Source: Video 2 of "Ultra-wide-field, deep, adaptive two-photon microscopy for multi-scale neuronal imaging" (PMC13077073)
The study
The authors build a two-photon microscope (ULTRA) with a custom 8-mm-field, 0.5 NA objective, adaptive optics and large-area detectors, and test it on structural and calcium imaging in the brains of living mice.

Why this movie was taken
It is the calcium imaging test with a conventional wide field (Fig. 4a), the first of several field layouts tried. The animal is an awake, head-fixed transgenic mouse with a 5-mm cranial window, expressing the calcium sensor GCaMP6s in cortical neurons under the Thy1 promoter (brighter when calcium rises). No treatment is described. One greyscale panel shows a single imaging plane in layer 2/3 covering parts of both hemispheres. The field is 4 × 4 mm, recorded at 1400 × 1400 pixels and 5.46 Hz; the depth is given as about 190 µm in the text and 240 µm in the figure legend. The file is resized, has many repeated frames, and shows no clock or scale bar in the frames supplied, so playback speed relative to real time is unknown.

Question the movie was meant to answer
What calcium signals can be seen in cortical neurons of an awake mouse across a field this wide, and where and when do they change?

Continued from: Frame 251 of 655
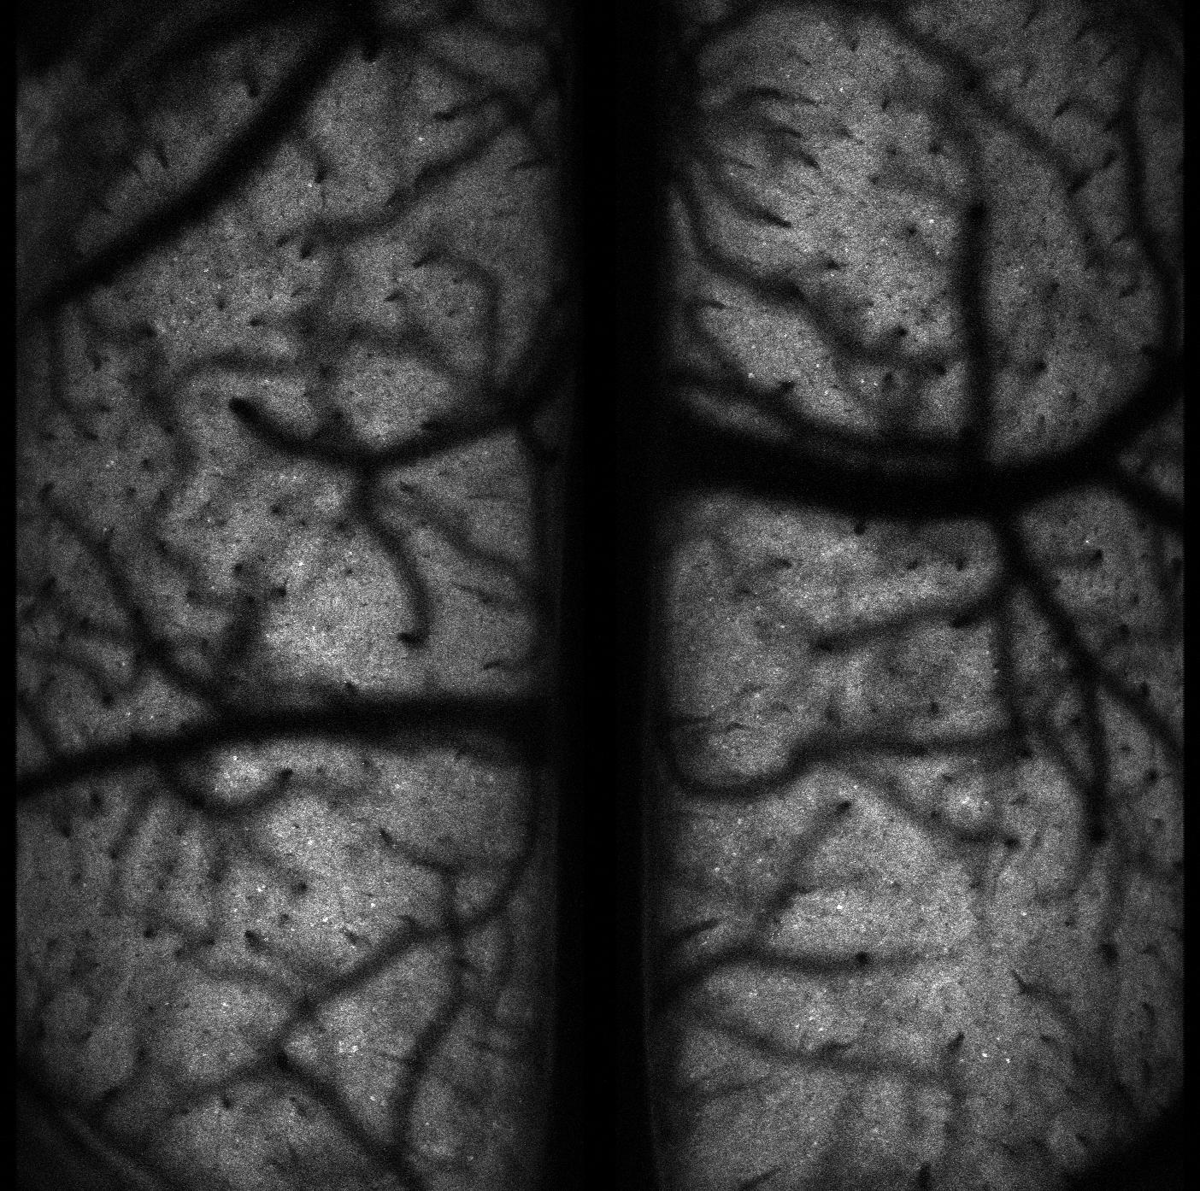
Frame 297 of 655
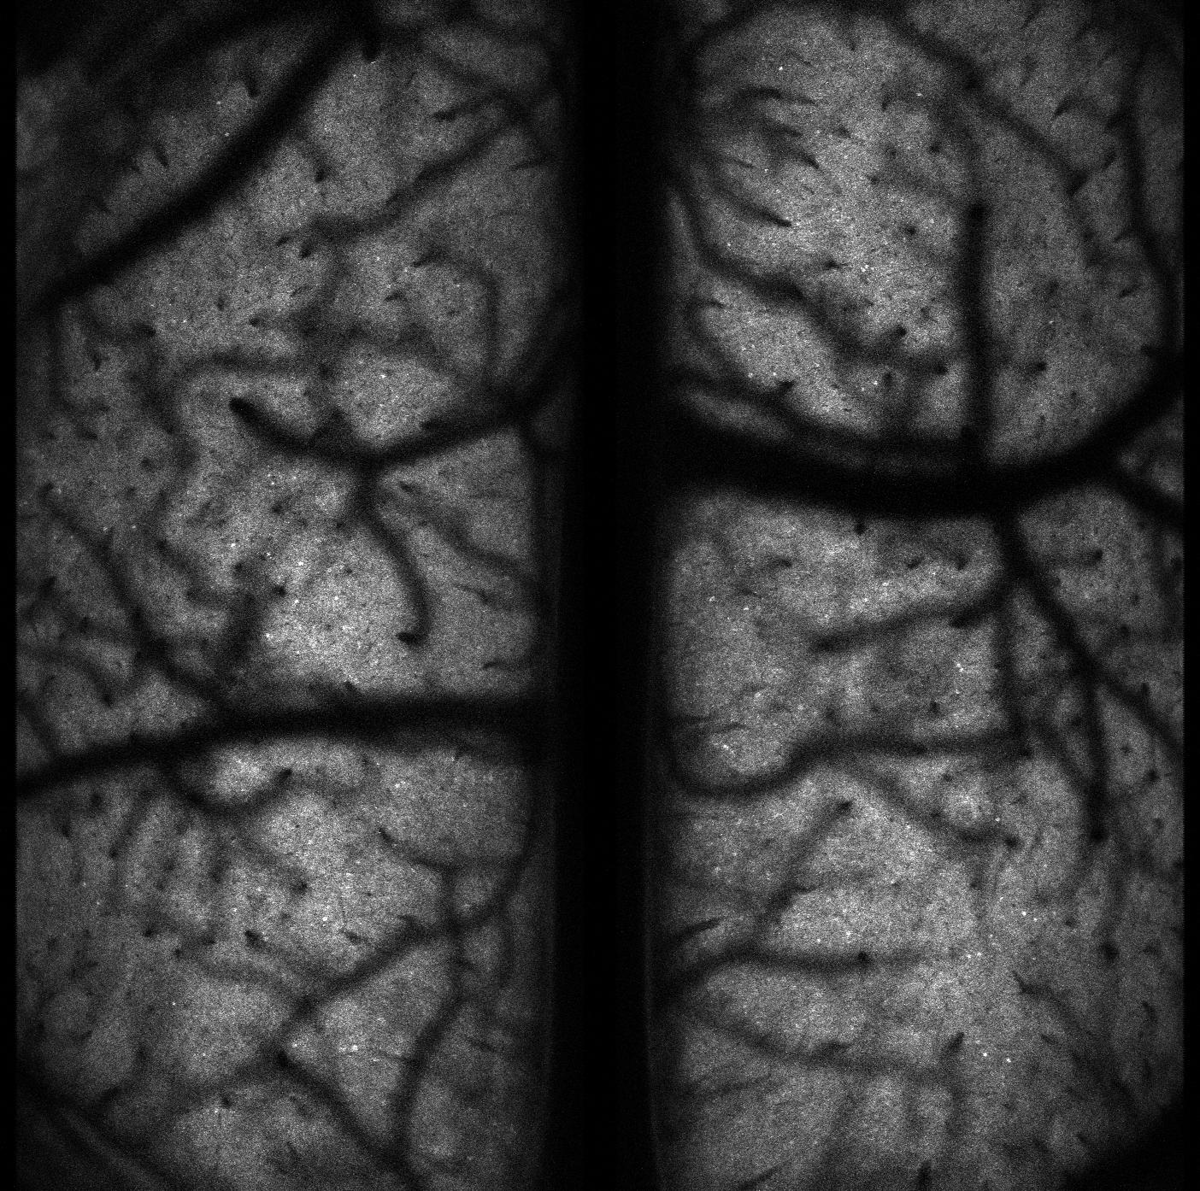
The cortex stays in its lull: no third-surge-scale recruitment returns in either hemisphere. Apart from one faint flicker near frame 263, when most of the field brightens by up to about 10% and dims at once, neuropil shows only small ups and downs. Activity is instead sparse and local, with individual cells brightening briefly in both hemispheres and on both sides of the transverse vessels. In the oblique-vessel hemisphere, layer 2/3 neurons between the branching vessel and the transverse vessel come and go and stand out again by the end; across the midline, scattered medial cells near the curved vessel do the same.

These neurons are probably firing in brief bursts on local inputs, without the shared drive that may have synchronised the surges. The brain is almost motionless and cell bodies are round, so motion is an unlikely cause, though noise could account for the faintest flickers.

Other points beyond the transverse vessels persist at both ends of the interval, including a pair near a vessel fork. They may be sensor-rich or steadily active cells. In the last few frames neuropil creeps up by about 3 to 7% in the territories that surged before, perhaps a first, weak return of shared input.

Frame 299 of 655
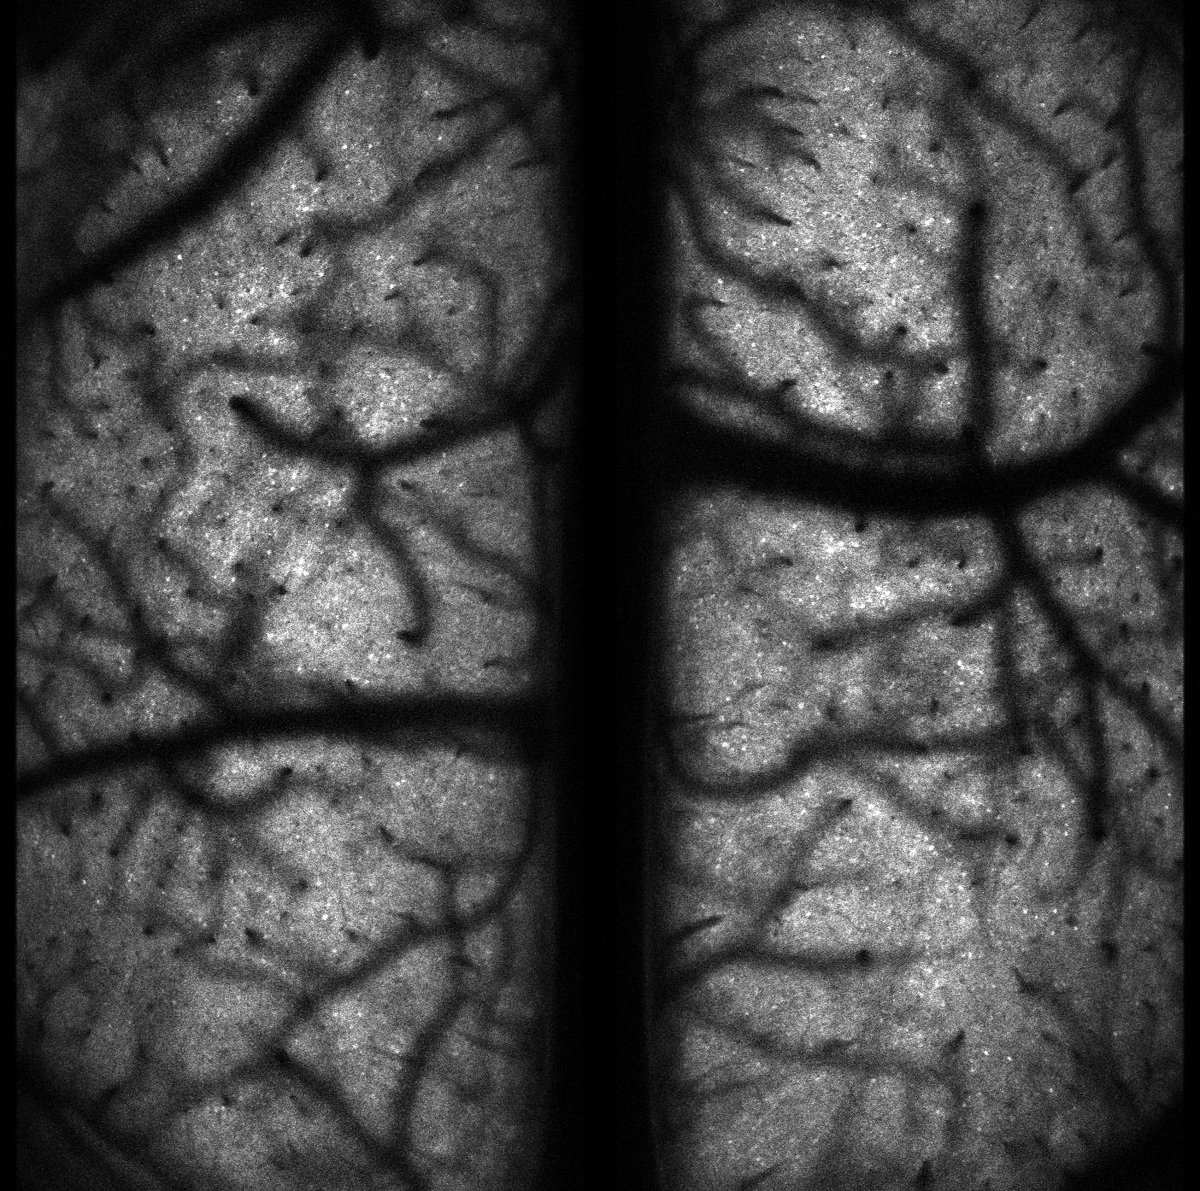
Layer 2/3 neurons leave the lull for a fourth large surge, as abruptly as in the third. Calcium rises in both hemispheres within two movie frames: many cell bodies light up beside the large oblique vessel and around the branching vessel. Across the midline, they light up densely on both sides of the broad transverse vessel, with brighter neuropil around them. No leading hemisphere can be resolved, so a shared drive such as arousal or movement remains plausible. The weak gain beyond the transverse vessel in the oblique-vessel hemisphere again argues against brighter illumination.

Not every neuron gains signal. Two bright cells between the curved and broad transverse vessels vanish, and the pair near the vessel fork loses prominence. GCaMP6s normally decays too slowly for such a quick loss, so a slight focus shift or a skipped stretch of recording probably contributes. Some fine vessels also change appearance, favouring a local focus shift, but the large vessels hold position, and losing a few cells cannot explain the widespread, regional gain.

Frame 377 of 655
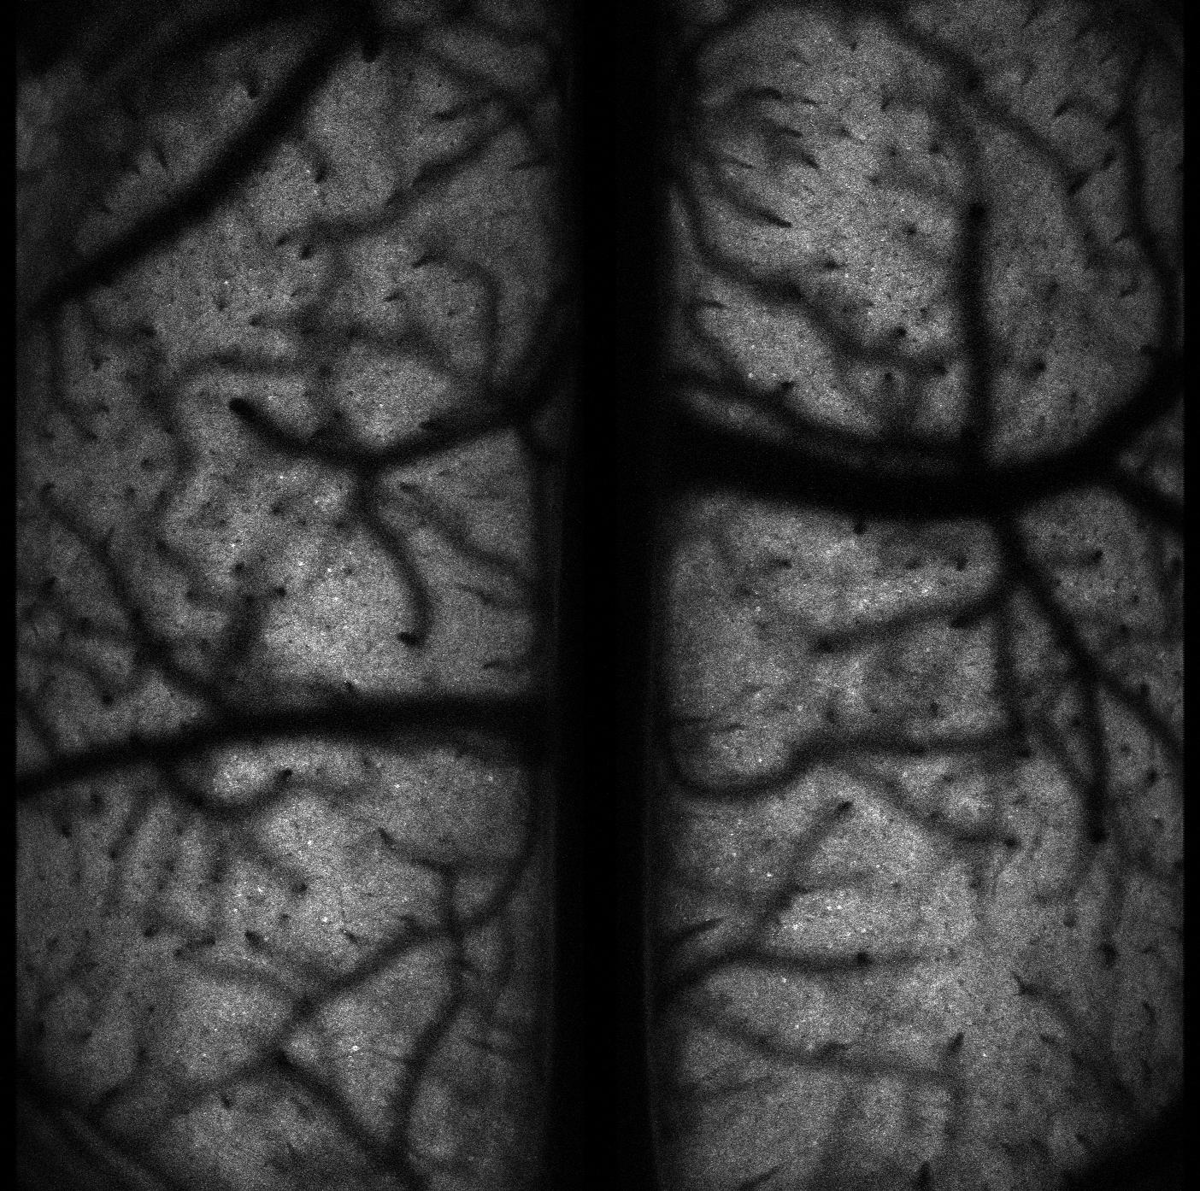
The fourth surge peaks early, is sustained by repeated bursts, then collapses in both hemispheres. Lateral tissue across the midline gains most, reaching about 75% above its quiet level within two frames of the onset, and tissue beside the large oblique vessel about 60%. Both then settle to a fluctuating plateau some 30 to 35% above. Different bright cells stand out from moment to moment across the midline, from the compact group near the curved vessel to more lateral neurons, but the regions rise and fall largely in step. Brain jitter of several micrometres recurs throughout and intermittently stretches the cells, so it belongs to the whole episode.

Calcium drops to its resting level between about frames 353 and 361, as the jitter stops. The most strongly recruited territories fall first; tissue beyond the transverse vessels in both hemispheres holds on a few frames longer. As after the third surge, loss of a shared drive plus calcium clearance is the likeliest explanation.

The lull pattern returns too: cells between the branching and transverse vessels, small clusters beyond the transverse vessels, and the pair near the vessel fork stand out again. The pair's return supports a temporary focus shift, blur or masking by the brighter background, and fits steadily sensor-rich cells.

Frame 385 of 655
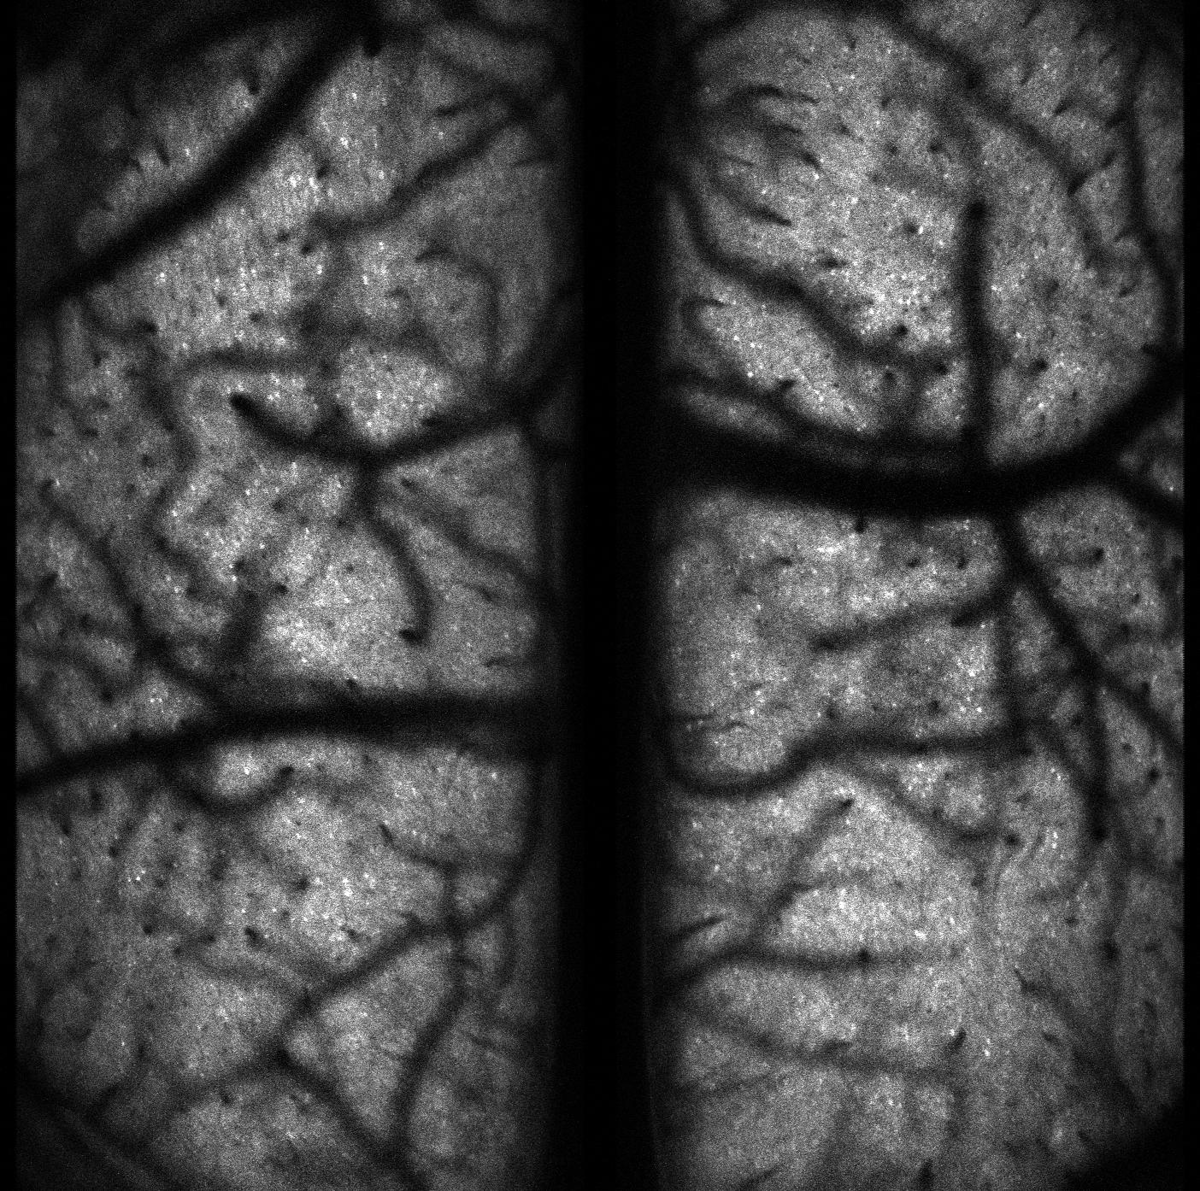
A fifth surge begins, and calcium starts to rise just before the brain visibly moves. At frame 379 the vessels are still in place while tissue in both hemispheres is already about 4 to 9% brighter. In the next frame seen, the whole brain is displaced by about 20 micrometres and its texture smears in one direction, and calcium climbs steeply. As the tissue sharpens, many layer 2/3 neurons are calcium-rich: beside the large oblique vessel, around the branching vessel, and across the midline on both sides of the broad transverse vessel and laterally. This strengthens the link to movement or arousal. The order also fits activity that prepares or accompanies movement, rather than brightening caused by it, although no behaviour is recorded and small body movements could have come first.

Cells beside the oblique vessel still look slightly stretched, but those across the midline are mostly round, so smearing alone cannot explain the gain. Beyond the transverse vessel in the oblique-vessel hemisphere the rise comes slightly later and reaches only about 17%, against about 50% beside the oblique vessel, again arguing against brighter illumination.

The pair near the vessel fork disappears as in the fourth surge. A movement-linked focus shift probably exchanges some cells while a genuine regional recruitment occurs.

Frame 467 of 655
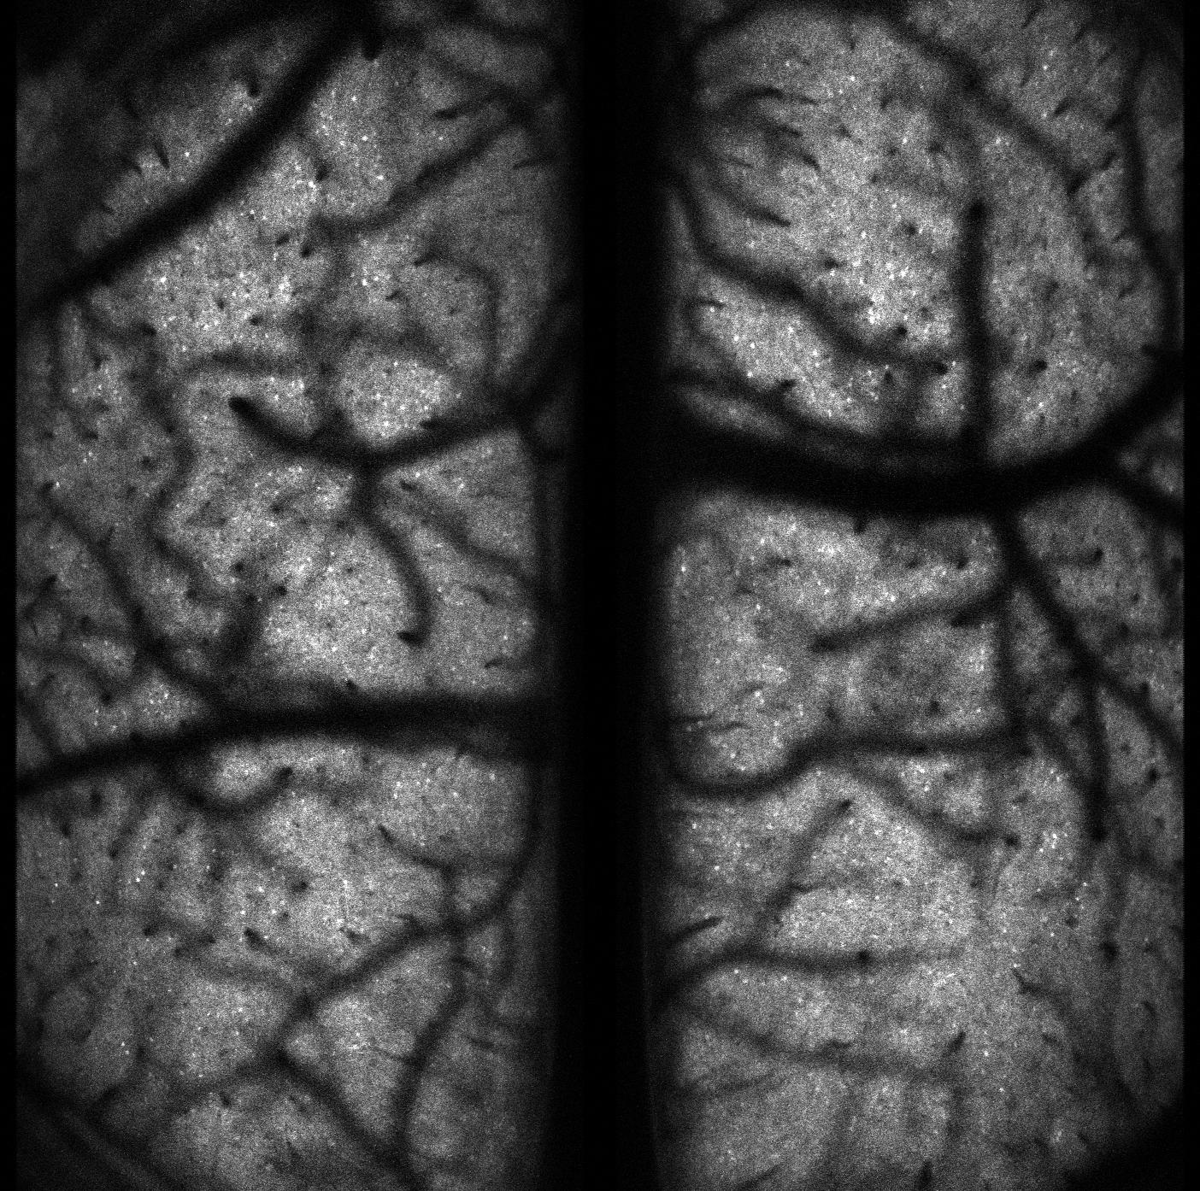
The fifth surge is short, and a sixth follows after a brief lull. Both hemispheres dim together, reaching the resting level by about frame 401, the tissue beside the large oblique vessel dropping most. Calcium then rises bilaterally from about frame 421 while the brain shifts by roughly 13 micrometres and its texture smears in one direction. This is another pairing of brain motion with recruitment, and it fits a movement or arousal drive, though no behaviour is recorded.

The sixth surge is not continuous. Around frames 453 to 459 calcium falls almost to its resting level across the whole field, and then it climbs again in both hemispheres to full strength by the end, most strongly beside the oblique vessel and laterally across the midline. The brain jitters through both halves and is briefly still in the gap. The shared drive probably lapsed and returned, since one burst would simply decay and the same territory is recruited twice. Counting this as one surge or two is a matter of definition.

Bright cells also stand out laterally across the midline, around the vessels beyond the broad transverse vessel, so the recruitment extends well away from the midline.

